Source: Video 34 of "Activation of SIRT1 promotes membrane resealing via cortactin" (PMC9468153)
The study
The authors use a laser to injure the plasma membrane of cultured cells and isolated mouse muscle fibres, film what follows, and test the roles of the deacetylase SIRT1, the actin-binding protein cortactin and drugs acting on SIRT1 or actin.

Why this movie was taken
The text does not describe this video. It is most likely a membrane repair assay on C2C12 mouse myoblasts, in a supplementary comparison of control cells with cells given cytochalasin D (blocks actin polymerization) or NMN (used as a SIRT1 activator); which treatment is shown is not known. Green is most likely FM 1-43, a membrane-impermeable dye in the medium used to follow dye entry into cells. Single confocal view, 100x objective. In the general protocol, images are taken every 5 s for 20 s before injury, a 1 x 1 µm spot is hit repeatedly with a 405 nm laser over about 20 s, then imaging continues every 5 s for 4 min. No clock or scale bar is shown.

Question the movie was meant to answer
After a laser injury, does green signal change in the targeted cell, where, and for how long?

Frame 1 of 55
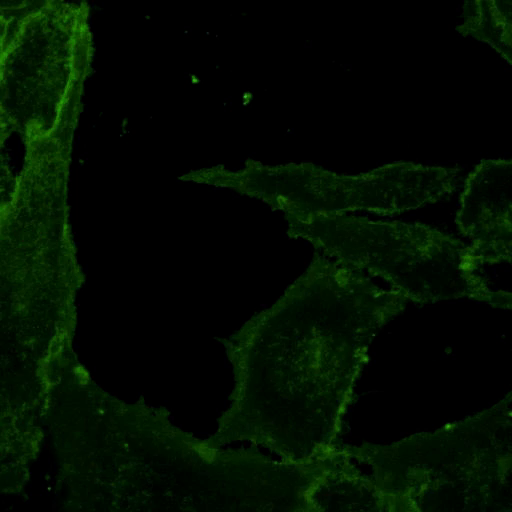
These are probably C2C12 myoblasts, spread and touching one another through narrow bridges, bathed in what is most likely FM 1-43. This dye fluoresces strongly only once it inserts into lipid and cannot cross an intact bilayer, so it marks the cell surface while the medium between the cells stays dark. A laser wound would open a path to the abundant internal membranes, and dye binding there would brighten the cell from the wound outward. In other cells, calcium rushing through such a hole triggers vesicle fusion, membrane shedding and cortical actin remodelling, which close it within seconds to minutes. The experiment therefore asks how much dye gets in and when entry stops; cytochalasin D would test the need for actin assembly, and NMN the effect of boosting SIRT1, though which condition this is remains unknown.

For now the membranes appear intact. The broad cell in the close-up carries its strongest signal along its free margin and at contacts with neighbours, where membrane is probably folded or overlapping, while its interior is dim. The fine puncta over its centre are probably surface ruffles or endocytosed dye. No cell shows a local burst of signal, so this serves as the pre-injury baseline.

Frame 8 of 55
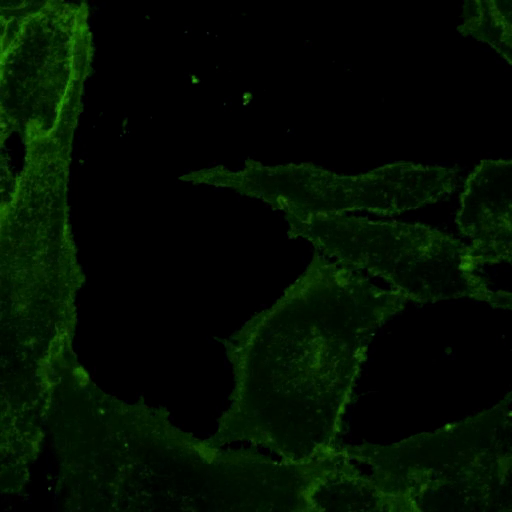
The broad myoblast is wounded in this interval, and FM 1-43 enters through its upper free margin, just below the contact with its upper neighbour. The margin holds steady through frame 5, then brightens by about half in a single step at frame 6 and by about two-thirds at frame 7, after which it levels off. This abrupt, single-site rise is what a laser breach should give: dye reaches internal membranes beside the hole and fluoresces as it binds. The laser itself is not seen, but five steady frames fit the 20 s baseline of the protocol, so frame 6 is probably the first image after injury.

By frame 8 the labelled patch has begun to extend inward, and the dim cytoplasm just beneath it is about half again as bright as before. The far end of the cell and the neighbours stay close to baseline, so the breach belongs to this one cell. A tiny bright point also appears at the margin, possibly membrane gathering at the wound. The opposite free margin loses some of its bright folds, but that decline starts before the wound, so it need not be a response to it.

At 5 s per frame about 35 s have passed, longer if the roughly 20 s of laser pulses fell between images.

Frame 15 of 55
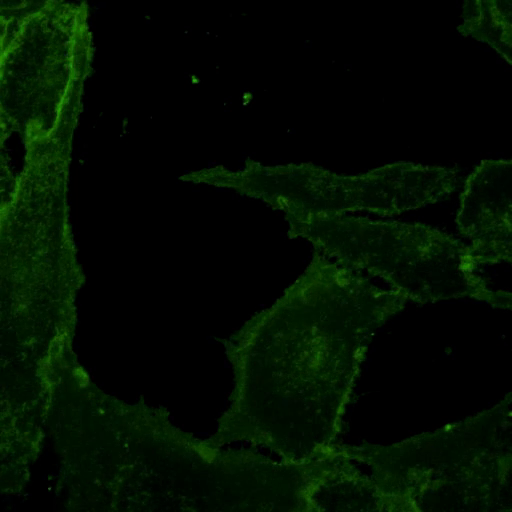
FM 1-43 now spreads from the wounded margin into the broad myoblast. The cytoplasm just beneath the wound rises to more than twice its starting level, a weaker gain reaches the edge of the central puncta, and about a fifth of the cell body is now clearly brighter than before injury, against about a twentieth at frame 8. The far end stays dim. A graded front of this kind fits dye moving inward while binding membranes such as endoplasmic reticulum on the way, which slows it and leaves a lasting trail.

The wound site itself barely brightens further. Entry has probably slowed, although membranes already saturated with dye next to a still-open hole would also plateau, so this does not prove resealing. Behind the margin, the patch concentrates into a brighter spot, which could be vesicles or folded membrane collecting at the injury. In control C2C12 cells in a similar assay, vesicles aggregate and fuse beneath the wound (PMC6594621), but vesicles cannot be resolved here.

Neighbouring cells change by about a tenth or less, and the margin neither bulges nor retracts clearly. At 5 s per frame about 70 s have passed, some 45 s after the first wounded image.

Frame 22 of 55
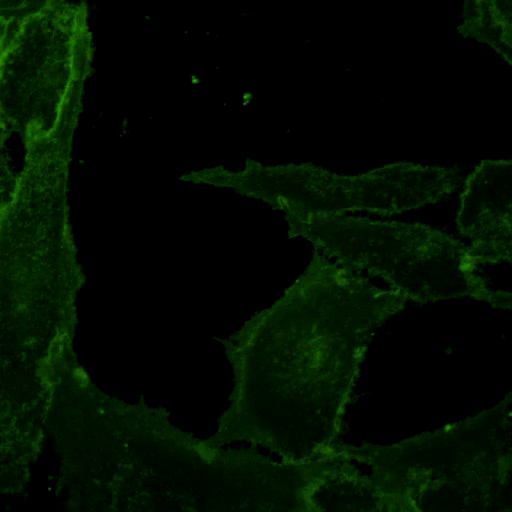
The dye that entered the broad myoblast continues to work its way toward the cell centre, more slowly than before. The haze among the central puncta strengthens and the brightened area grows from about a fifth to a quarter of the cell body, while the cytoplasm next to the wound has stopped rising and the wound margin slips slightly. A front that advances while its source no longer brightens is what I would expect if most of the dye entered early and is now redistributing. A smaller, continuing leak is not excluded.

The central gain belongs to the wounded cell: the neighbours stay level or dim slightly, which also argues against endocytosis everywhere or a general focus change as its cause. The diffuse patch behind the wound narrows toward a short line just inside the margin, and the bright point on the edge remains. These may be membrane gathered at the repair site or simple folds.

The cell keeps its outline and bridges, with no blebbing or retraction. At 5 s per frame about 105 s have passed, some 80 s after the first wounded image.

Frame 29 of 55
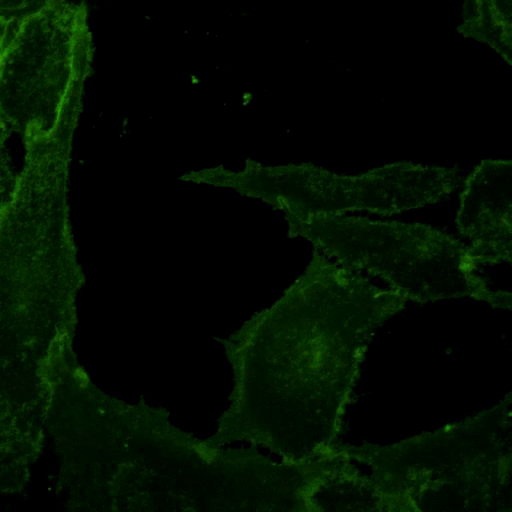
FM 1-43 keeps accumulating slowly over the centre of the broad myoblast, while the region beside the wound holds level or fades slightly. About a third of the cell body is now brighter than before injury, and the haze begins to fill in between the central puncta, so they stand out less. Dye is therefore still shifting onto membranes deeper in the cell, probably the dense endoplasmic reticulum and vesicles around or over the nucleus. Further entry at a low rate could add to the same gain.

No new surge appears at the wound. The rise across the whole cell is slower than in the first 45 s after injury, as expected if the breach has closed or become very small. Dye-based assays read a plateau as repair and an unabated rise as failure (PMC7432481); this cell is slowing but has not fully levelled off.

The neighbours remain steady or slightly dimmer, and the outlines and bridges hold. At 5 s per frame about 140 s have passed, some 115 s after the first wounded image.

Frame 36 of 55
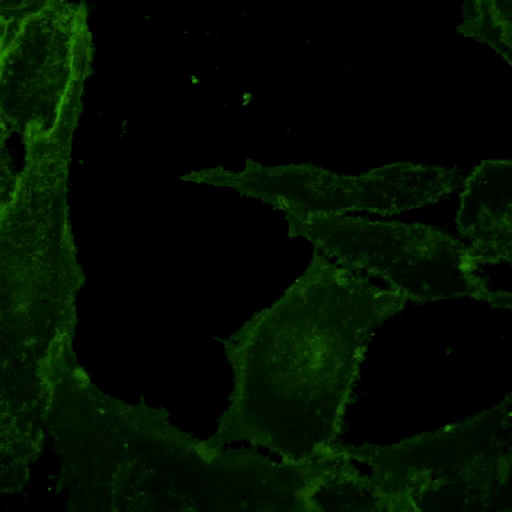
The wounded myoblast gains dye only slowly, and the membrane behind its injury has a clearer shape. A thin, hooked line of FM 1-43 lies just inside the wounded margin, where the diffuse patch of early dye entry was brightest, so it is probably connected with the wound. It could be folded or newly fused membrane at a repair site, or a ruffle. Actin is not labelled, so its part cannot be judged, nor can the presence of cytochalasin D.

Over the cell centre the haze is fuller and rounder and now takes in nearly two-fifths of the cell body, while the far end is still near its starting level. The small point on the margin has also brightened.

Toward the end of the interval the other cells begin to brighten slightly as well. That shared change cannot come from this wound. More dye in the surface membranes, or a change in focus or illumination, could cause it, and it makes the wounded cell's own gain harder to read. At 5 s per frame about 175 s have passed, some 150 s after the first wounded image.

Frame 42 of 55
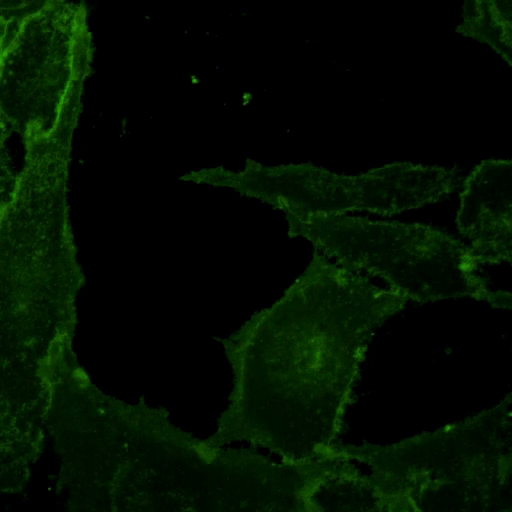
All the cells in view now brighten together, so the wounded myoblast's rise is no longer a simple measure of dye entering through its wound. Several neighbours gain about 7% over this interval, the large cell below about 10%, and stray particles in the medium at most slightly. FM 1-43 still inserting into surface membranes, ordinary endocytosis or a focus shift could each contribute.

Against that background the broad cell gains only slightly more than its neighbours, and its excess stays where the earlier spread left it: strongest between the wound and the centre, fading toward the far end. The central streak keeps its place as haze builds around it, which fits dye retained on perinuclear membranes, though folds over the thick cell centre are possible.

The hooked line beside the wound persists with little change, and the point on the margin stays bright. Long-lived structures there suit gathered or fused membrane better than a passing ruffle. The margin itself does not recede. At 5 s per frame about 205 s have passed, some 180 s after the first wounded image.

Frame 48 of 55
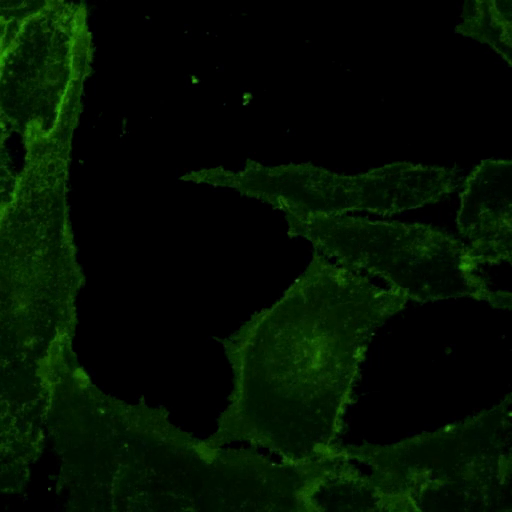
The broad myoblast brightens by nearly a tenth, and most of this matches a rise shared by its neighbours rather than fresh entry at the wound. After allowing for that shared rise, its excess grows by only a percent or two, and the wound site does not outpace the field. This slowing is compatible with a closed or nearly closed membrane. The correction is imperfect, however, because the neighbours do not all rise equally, with the large cell below gaining about as fast as the wounded one.

The exception is local: the tiny point on the wounded margin brightens more than the surrounding membrane. Membrane accumulating or being shed at the wound would do this, while a small fold moving into focus is an alternative. The hooked line just inside stays in place.

The haze over the centre persists around the streak, the far end remains the dimmest part of the cell, and the free margins and bridges barely move. Nothing in this interval separates cytochalasin D, NMN or control. At 5 s per frame about 235 s have passed, some 210 s after the first wounded image.

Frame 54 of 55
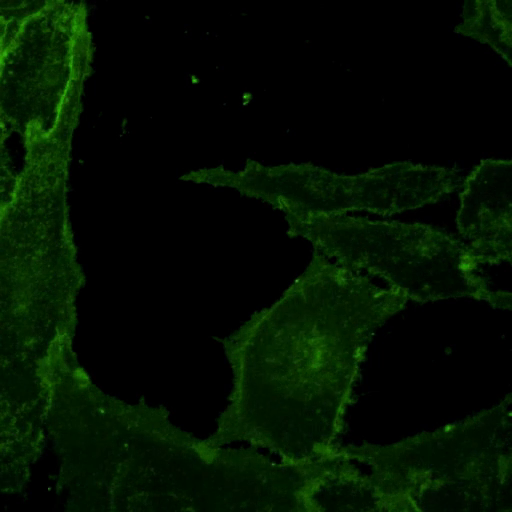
The wounded myoblast ends the recording with much of its interior still labelled, and its signal is almost level relative to the average of the other cells. In absolute terms it is still climbing, as they are, and stands a little over half above its starting level. Three other cells have gained only about 17 to 28%, but the large cell below has gained nearly as much as the wounded one, so the average hides real differences. The wounded cell is set apart mainly by the pattern: an early rise at one margin, then an inward spread that leaves the zone between wound and centre at more than twice its starting level and the centre nearly doubled.

Such retention is expected of a dye that stays bound to membrane, so lasting brightness does not mean a lasting hole. A slow residual leak and simple uptake shared by all the cells are both still possible.

The point on the wounded margin is now among the brightest spots on the cell, with the hooked line beside it and no clear bulge or dent of the edge. At 5 s per frame about 265 s have passed, some 240 s after the first wounded image, close to the protocol's 4 min of follow-up.

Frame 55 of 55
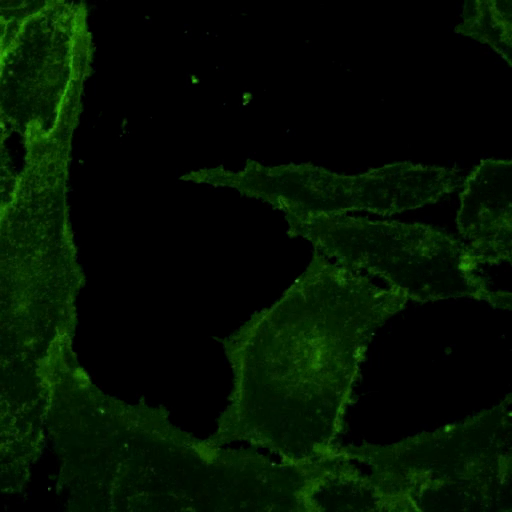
The myoblasts do not visibly change in this last step. The wounded cell keeps its bright point and hooked line at the injured margin, its haze between margin and centre and its dimmer far end, and the central streak stays in place. The dye that came in is still held on internal membranes as the recording stops at about 270 s, at 5 s per frame.

The movie therefore gives an onset, at frame 6, and a lasting signal of about 245 s, but not a firm end of entry. The quick plateau at the wound and the slowing rise in the cell favour resealing, yet brightening shared by all the cells blurs the late phase. Without a matched comparison, neither cytochalasin D nor NMN can be credited or excluded.

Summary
These cells, probably C2C12 myoblasts, keep FM 1-43 out with an intact lipid bilayer, so the dye first labels surface membrane, folds and some vesicles. A wound exposes internal membranes to dye until resealing stops entry.

The broad cell is steady through frame 5. At frame 6 (about 25 s at 5 s per frame, not counting any gap for the laser pulses) its upper free margin, just below the contact with its upper neighbour, brightens by about half in one step, and by two-thirds at frame 7. Dye then spreads inward: by frame 15 the nearby cytoplasm has more than doubled, and by frames 22 to 36 the haze reaches and fills the centre, while the far end stays near its starting level. The wound site levels off within two frames and the cell's gain slows. A bright point and a hooked line form at the wound and persist.

From about frame 33 every cell brightens, so later gains are only partly due to the wound. The sudden onset at one site fits a laser breach, probably followed by resealing or near-closure. The laser is not seen.

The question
Yes. Signal rises in the targeted cell, first at its upper free margin between frames 5 and 6, then inward toward the centre. It lasts to the end, about 245 s after onset. At the end the zone between wound and centre is more than twice, and the centre nearly twice, its starting level, including the rise shared with other cells.

Because bound dye stays bright, this duration is not how long the hole was open. The fast plateau at the wound and slowing whole-cell gain favour resealing; dye assays read a plateau as repair and an unabated rise as failure (PMC7432481). Relative to the average neighbour, the cell is almost level after about frame 48, but the neighbours differ, so the end of entry is not firmly timed. Treatment is not identifiable.

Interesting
A point on the wounded margin brightens more than the surrounding membrane late in the movie, and a hooked line lies just inside it. They could be accumulated repair membrane, shed membrane or a fold. In a similar assay, control C2C12 cells patched the wound with a convex membrane, while inhibiting SIRT1 left a concave one (PMC6594621); here the edge shows neither clearly. I am confident that these structures persist, less so of what they are. Co-imaging F-actin, cortactin and annexin A2 would help.

The dye spreads deep into the cell and lingers around the central streak, although the wound site stops brightening early. Redistribution along endoplasmic reticulum and perinuclear membranes would explain this, but a slow leak would look similar. The streak itself predates the wound. An endoplasmic reticulum marker, or washing out the dye after 30 s, would separate them.

All cells brighten late, by about 17 to 54% overall, and the large cell touching the wounded one gains most among the neighbours. Shared dye uptake, endocytosis or a focus or illumination change could contribute; transfer through contacts is a more remote guess. An unwounded field imaged identically would test this and allow the wound signal to be corrected.

